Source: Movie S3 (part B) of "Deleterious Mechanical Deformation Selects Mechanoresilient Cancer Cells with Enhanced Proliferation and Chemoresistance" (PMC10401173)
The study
The authors push suspended human cancer cells through capillary-sized constrictions in a microfluidic device, and compare the cells before and after this mechanical challenge.

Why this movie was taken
It is one of a pair following single MCF7 cells (human breast cancer line) in transit. The image is greyscale transmitted light, with no fluorescent marker, in one panel between black side bars. The two elongated bright-edged shapes are device pillars; the printed gap size is 5 µm. In the selection device the channel is 10 µm high. The white arrow most likely gives the flow direction (upward), as in the authors' other movies. A yellow arrow and text are added by the authors near the end. Frame interval, flow rate for this clip and whether the cell was selected beforehand are not stated; there is no clock or scale bar.

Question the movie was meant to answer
How do the shape and integrity of the cell body behave as the cell is driven into the constriction?

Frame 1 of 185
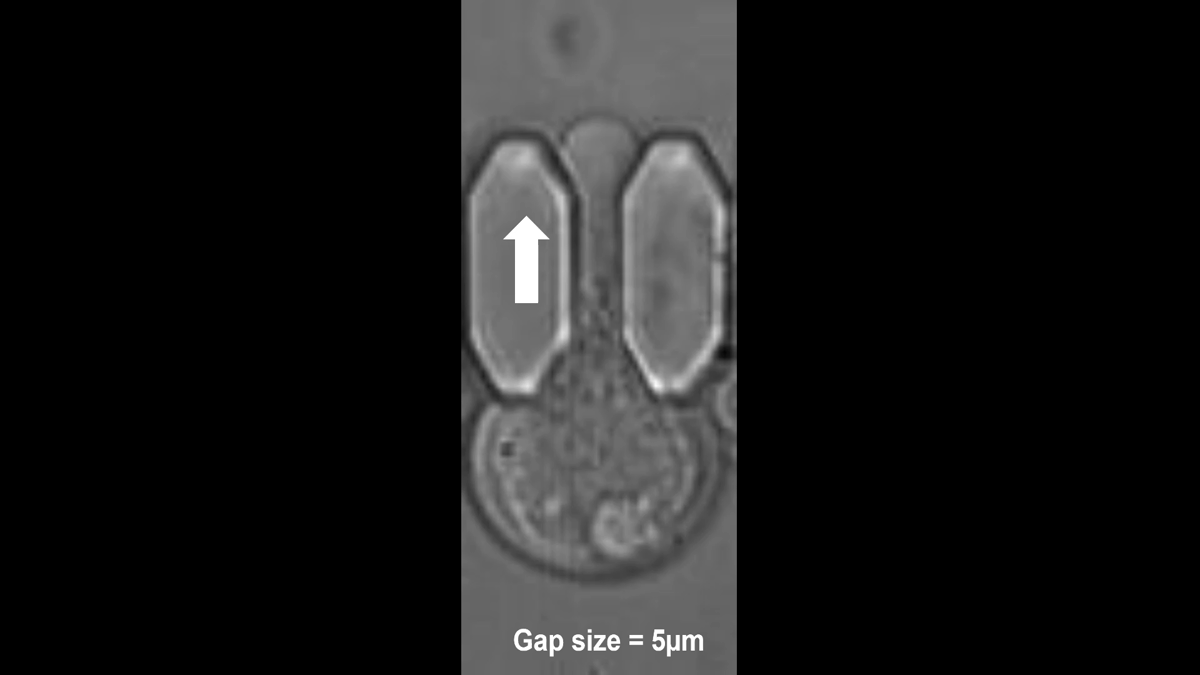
A suspended MCF7 cell is already wedged into the constriction when the clip opens, its body deformed between two rigid pillars and probably pushed by the pressure difference across it. Its rear remains a broad, rounded mass upstream, roughly five times wider than the 5 µm gap and probably flattened by a low ceiling. The cytoplasm tapers into the gap, and a bulb has emerged and widened at the exit.

In such cells, a thin actomyosin cortex tethered to the plasma membrane resists shape change, membrane folds supply extra surface, and the nucleus is usually the stiffest large part to squeeze through. The experiment asks whether these layers deform together and stay intact.

The cell's contents are already sorted along its length: granular cytoplasm fills the rear and the gap entrance but thins out about midway, while the leading part is smooth and bounded by a continuous rounded edge. This suggests a bleb, where membrane lifts off the cortex and fills with cytosol while organelles lag behind, although without a membrane or actin label a cortex-backed, organelle-poor protrusion is also possible. A cluster of coarse granules or vesicles sits at the rear; the nucleus cannot be identified confidently. No break in the cell's outline is visible yet.

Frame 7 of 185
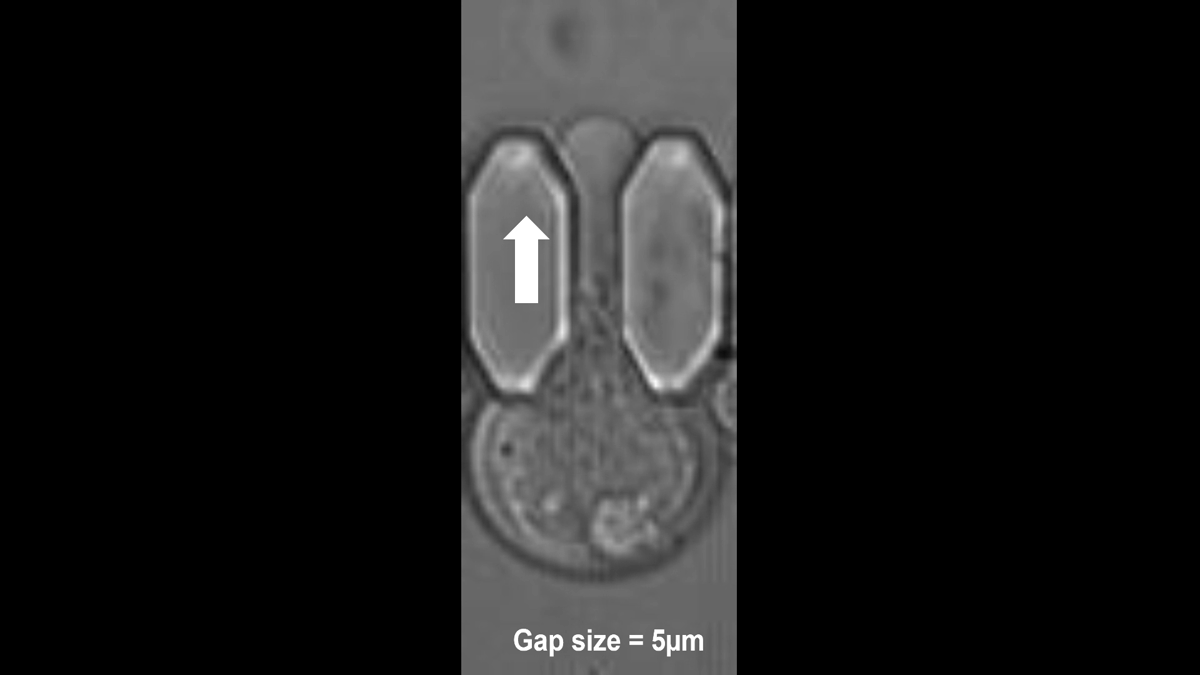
The cell is essentially stalled in the constriction over these seven frames: the bulb at the exit does not advance or widen, the rear stays as broad as before, and the front edge of the granular cytoplasm remains about midway along the gap. The driving pressure is therefore probably close to balanced by tension in the cortex and membrane, friction against the pillars, and the resistance of the bulky interior at the entrance. Without a known frame interval, a slow creep cannot be excluded.

The smooth leading part did not fill with granules while the cell sat still, so the separation of contents persists at least this long. That fits organelles being held back in the body by a cytoskeletal mesh or by crowding at the entrance, but it does not distinguish a bleb from a cortex-backed protrusion. The cell's outline remains continuous.

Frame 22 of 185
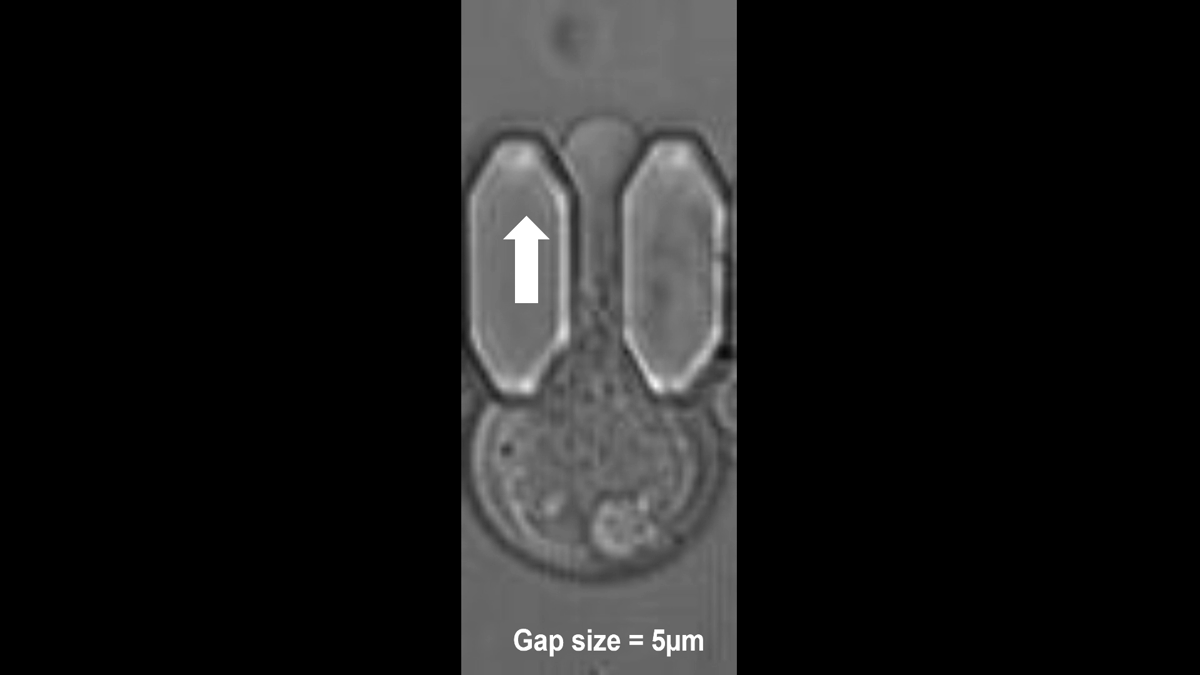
The cell remains held up in the constriction, with no net advance: its rear keeps its width, and the granular cytoplasm still ends about midway along the gap. The one small change is at the exit, where the smooth bulb leans slightly toward the pillar opposite the arrow, partway through the interval, and stays there without clearly growing. The bulb is therefore probably soft and only loosely held by the pillar walls, so a slight change in local flow or wall contact could tilt it. An active cortical contraction is possible, but nothing here requires it.

Granules at the gap entrance change in fine texture but do not stream forward, so bulk cytoplasm is not visibly feeding the bulb. The longer pause strengthens the idea that the organelle-rich interior is retained while the leading part stays clear. The outline is still continuous, with no sign of rupture.

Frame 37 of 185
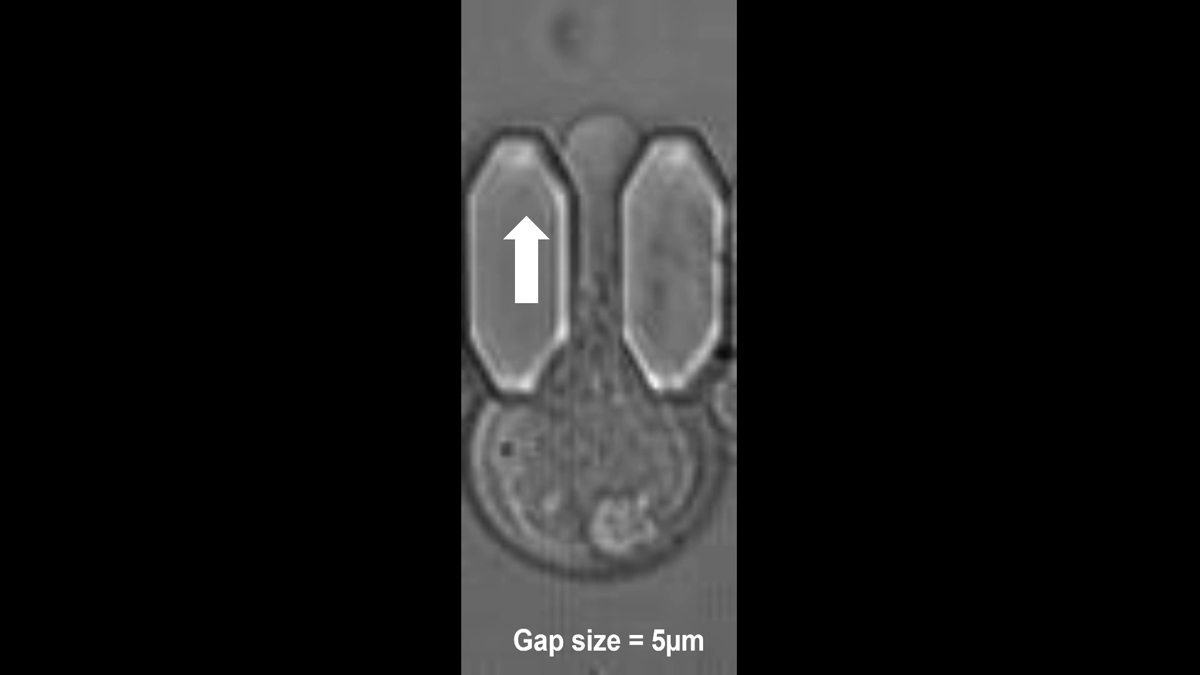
The cell stays arrested, with no advance through the gap: bulb, pillars and rear edge shift together by a tiny amount, which is drift of the whole field rather than movement of the cell. The bulb neither grows nor pulls back, and the granules stop at the same place midway along the gap.

The individual granules near that boundary also keep almost the same arrangement, and the coarse cluster at the rear stays put. Freely flowing cytoplasm would be expected to carry or reshuffle them, so the organelle-rich interior is probably jammed or held by a cytoskeletal mesh, although the unknown frame interval means this could be a very short time.

In many cells, a bleb stops growing as an actin cortex reassembles beneath its membrane and then retracts; the bulb's steady size could mean such a cortex or simply balanced pressure, and no retraction is seen. The outline remains continuous.

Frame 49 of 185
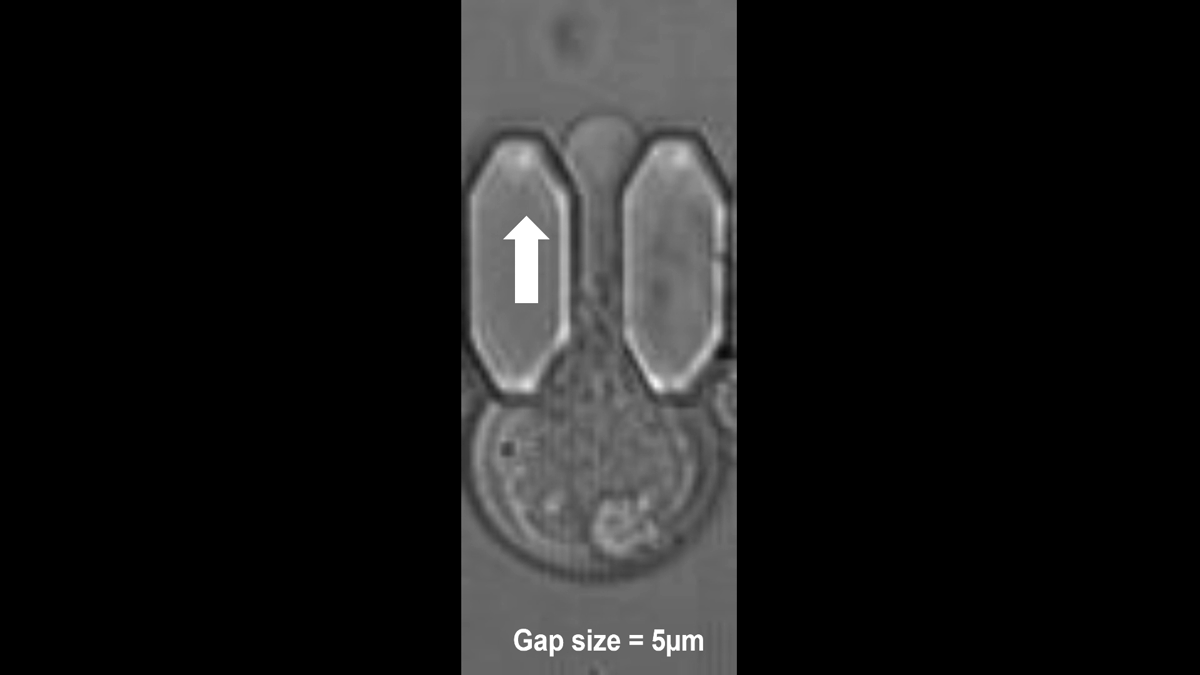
The cell remains arrested, with no detectable change in its bulb, its rear or the limit of its granular cytoplasm. The granules just behind that limit again keep their arrangement apart from flicker in their texture, so the organelle-rich interior is still not visibly draining into the clear leading part. This supports a jammed or mesh-held interior, but with no known frame interval it cannot show whether the cortex has had time to remodel.

The resting cell also shows a smooth rim between the granular interior and the outer edge of its rear. This could be organelle-poor peripheral cytoplasm, or membrane lifted away from the cortex, which would mean that the separation of contents is not confined to the gap. Refraction at the cell's curved edge can produce a similar band, so it is not evidence of detachment by itself. The outer boundary shows no break.

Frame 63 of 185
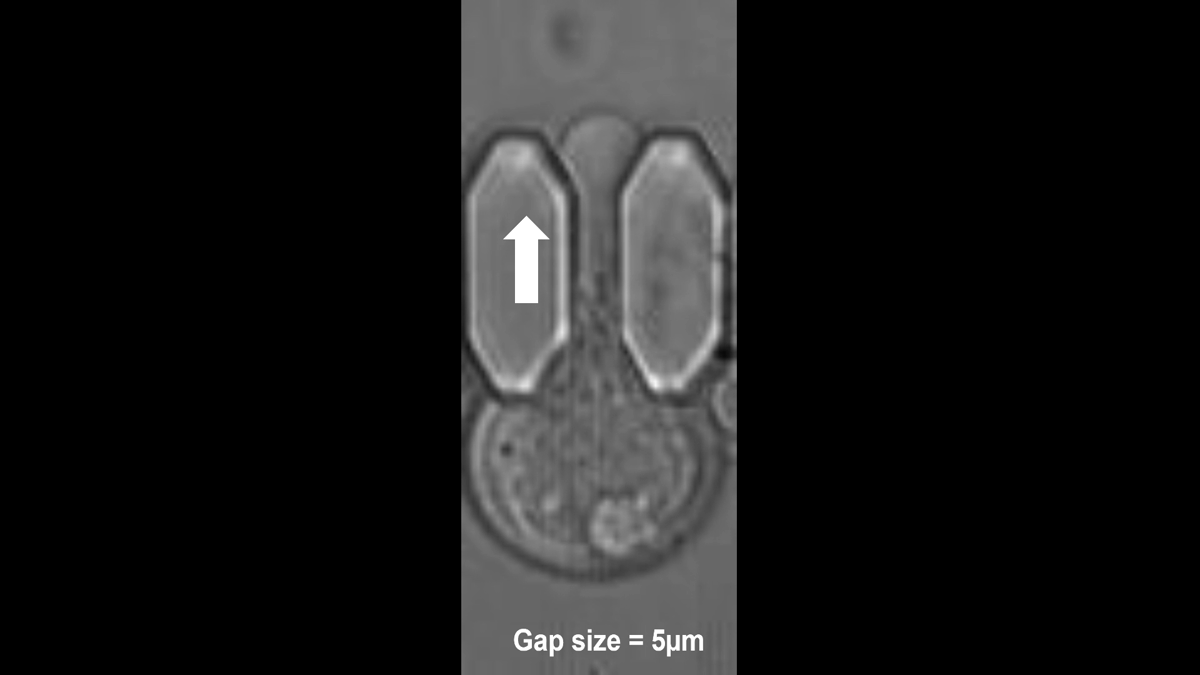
The cell is held up but not quite stopped. Cell and pillars share a regular sway of about 28 frames per cycle. Measured against the pillars, the granular interior in the gap has crept only about 0.1 µm toward the exit since the clip began, and the rear edge has followed by roughly half as much. Motion this slow fits a viscous or fluid-filled elastic body yielding gradually under a push, so the driving pressure is probably still on; without a frame interval the rate is unknown.

The bulb keeps the lean it took up near frame 22 and has not moved back toward the arrow-marked pillar. The tip therefore seems to rest in its new position rather than swinging freely, and active contraction is not needed to explain it.

The dark granules at the front keep their arrangement as they creep, the granular front stays midway along the gap, and the clear leading part does not fill with organelles. Resistance therefore probably still comes from the bulky, organelle-rich interior at the entrance, with cortex and membrane tension holding the tip. The outline is continuous, so the cell has so far tolerated this sustained deformation without visible rupture.

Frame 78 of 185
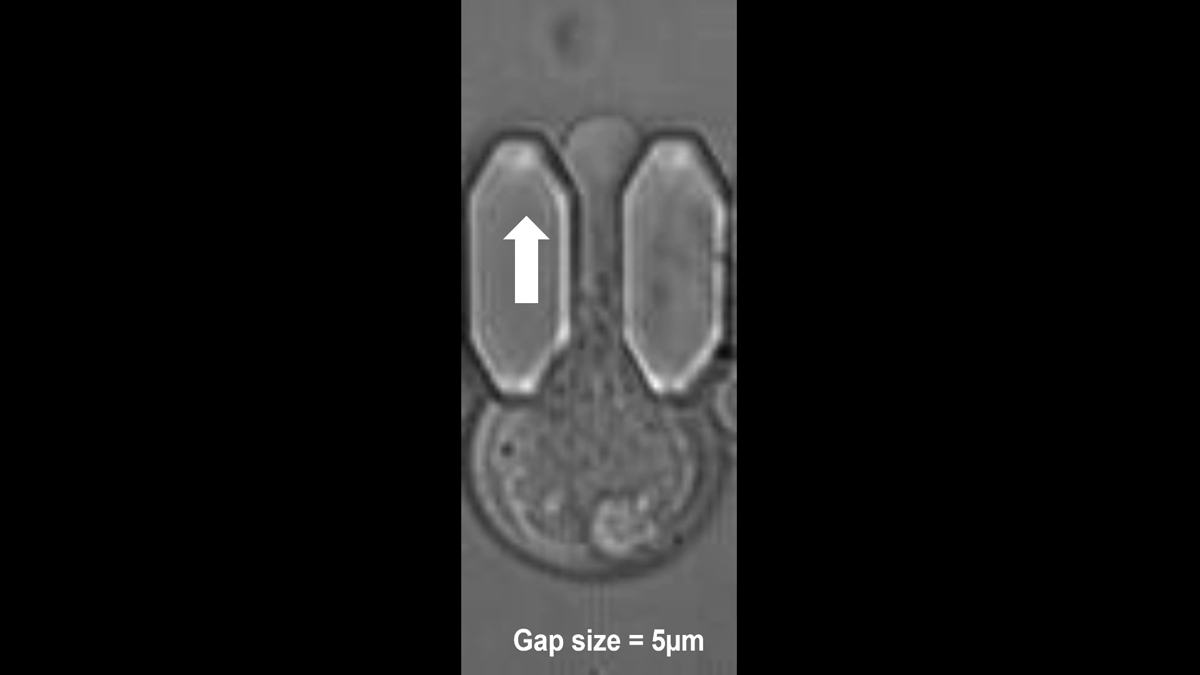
The cell remains arrested, with no visible change beyond a slight shared drift of cell and pillars. Its smooth bulb neither grows nor retracts, its rear keeps its width, and its granular cytoplasm still ends midway along the gap. Any tilt of the bulb is no larger than the drift, so nothing here strengthens the earlier idea of a tip swaying under the flow.

The dark granules at the leading limit of the organelle-rich cytoplasm again keep nearly the same places, and the coarse cluster stays at the rear. The interior therefore behaves as a held or jammed mass rather than a fluid draining into the clear leading part, probably through crowding or a cytoskeletal mesh. The steady bulb is still compatible with either balanced pressure or a supporting cortex. The cell's outline remains continuous, with no visible rupture or detached fragment.

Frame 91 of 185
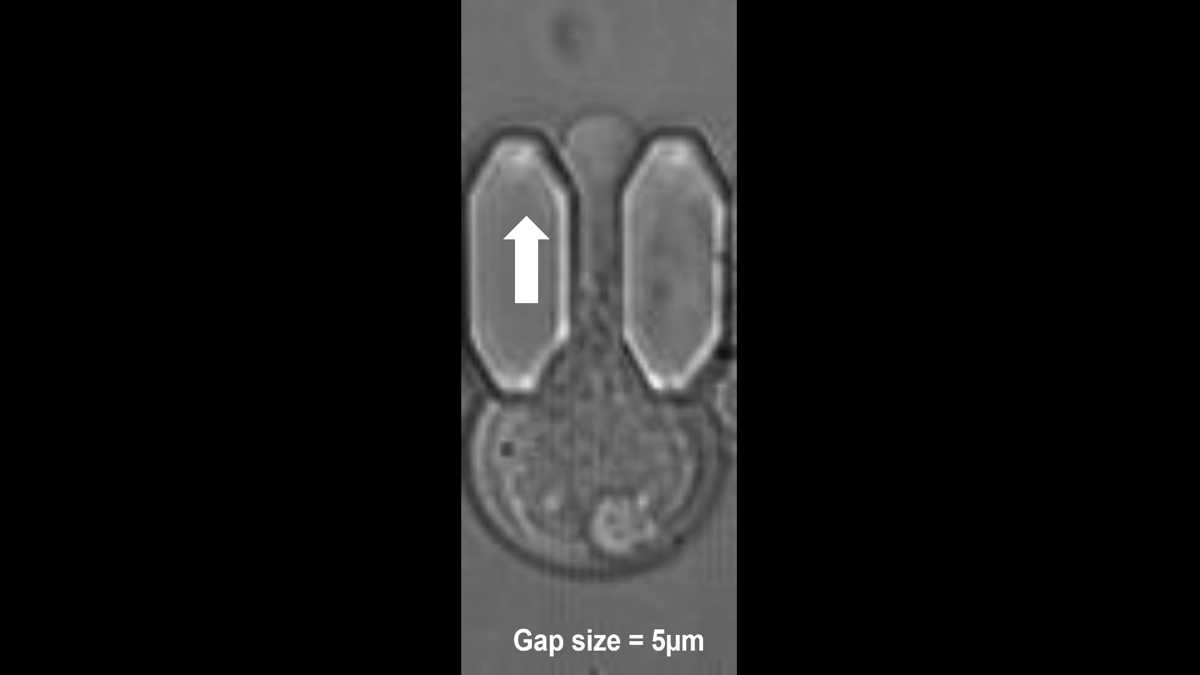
The cell's clear tip moves for the first time since frame 22, while its body stays held. The bulb keeps its lean until about frame 89, then tips toward the arrow-marked pillar; by frame 91 both flanks have shifted the same way by 0.2–0.4 µm without widening. So quick a move without growth looks like a pivot, from a contact slipping or local flow changing, rather than new cytosol arriving.

Behind it the granular cytoplasm still ends midway along the gap and the coarse cluster does not jump, although the granules in the gap have now crept about 0.15 µm since the start.

The long hold before the tilt is informative because the bulb is already wider than the gap. A simple liquid drop with constant surface tension resists most while its cap is narrowest in the gap; once the cap widens beyond the exit, the same pressure should push it through. This cell barely advances, so surface tension alone probably does not hold it. A viscous or elastic interior, a jammed organelle mass or wall friction are likelier additions, provided the driving pressure is still on; that cannot be checked directly. The outline remains continuous.

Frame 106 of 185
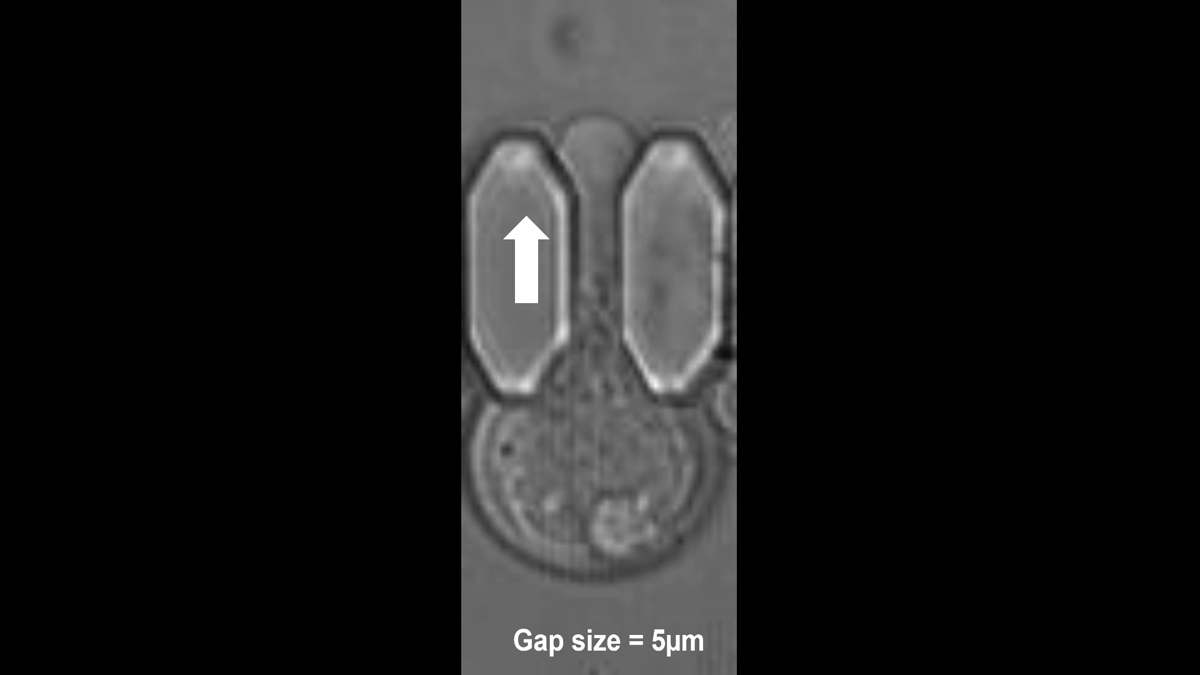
The cell's bulb completes its tilt toward the arrow-marked pillar within the first few frames and then stays there, with little change in size. From its position before the tilt, its flanks have moved roughly 0.6 µm, well beyond the shared sway, and now sit past where they began the clip, so the lean seen around frame 22 is fully reversed. This strengthens the earlier idea of a compliant tip that can pivot at the exit while the trapped body stays still.

Local flow or wall contact probably moves it. At about frames 103–106 a pale, rounded profile bulges into view beside the opposite pillar's downstream end. It is probably part of another cell emerging from the adjacent gap, since a rounded flank has been visible at that gap's upstream side throughout. Its arrival would suggest that flow is still on, but it comes more than ten frames after the tilt and cannot explain its onset.

Behind the bulb, granules still stop midway along the gap, and the rear cluster keeps its place. The tilt therefore did not release the organelle-rich interior, and the cell's outline remains continuous.

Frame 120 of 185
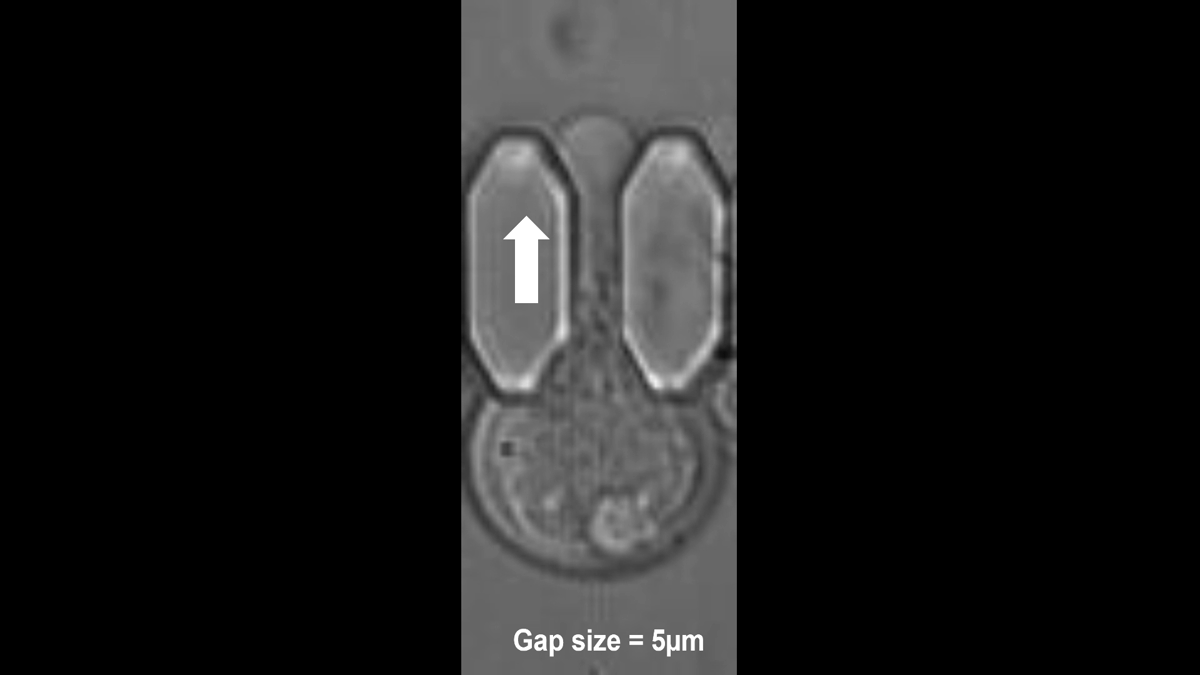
The cell remains arrested, with no change beyond slight drift and flicker in granule texture. Its bulb keeps the tilt toward the arrow-marked pillar without clearly growing, so the tip has settled in its new position rather than swinging back or leading the body through. A steady local force or wall contact could hold it there, but active contraction is not needed.

At the entrance, the dark granules keep nearly the same arrangement where the cytoplasm narrows, and the rear cluster has not moved forward. The organelle-rich interior therefore still behaves as a held mass, probably crowded or mesh-bound.

The textured profile beside the opposite pillar's downstream end also stays in place, so it is not clearly a cell passing by. It could be part of a neighbour held in the adjacent gap, and my earlier use of it as a hint of continuing flow is weakened. The trapped cell's outline remains continuous, with no visible rupture.

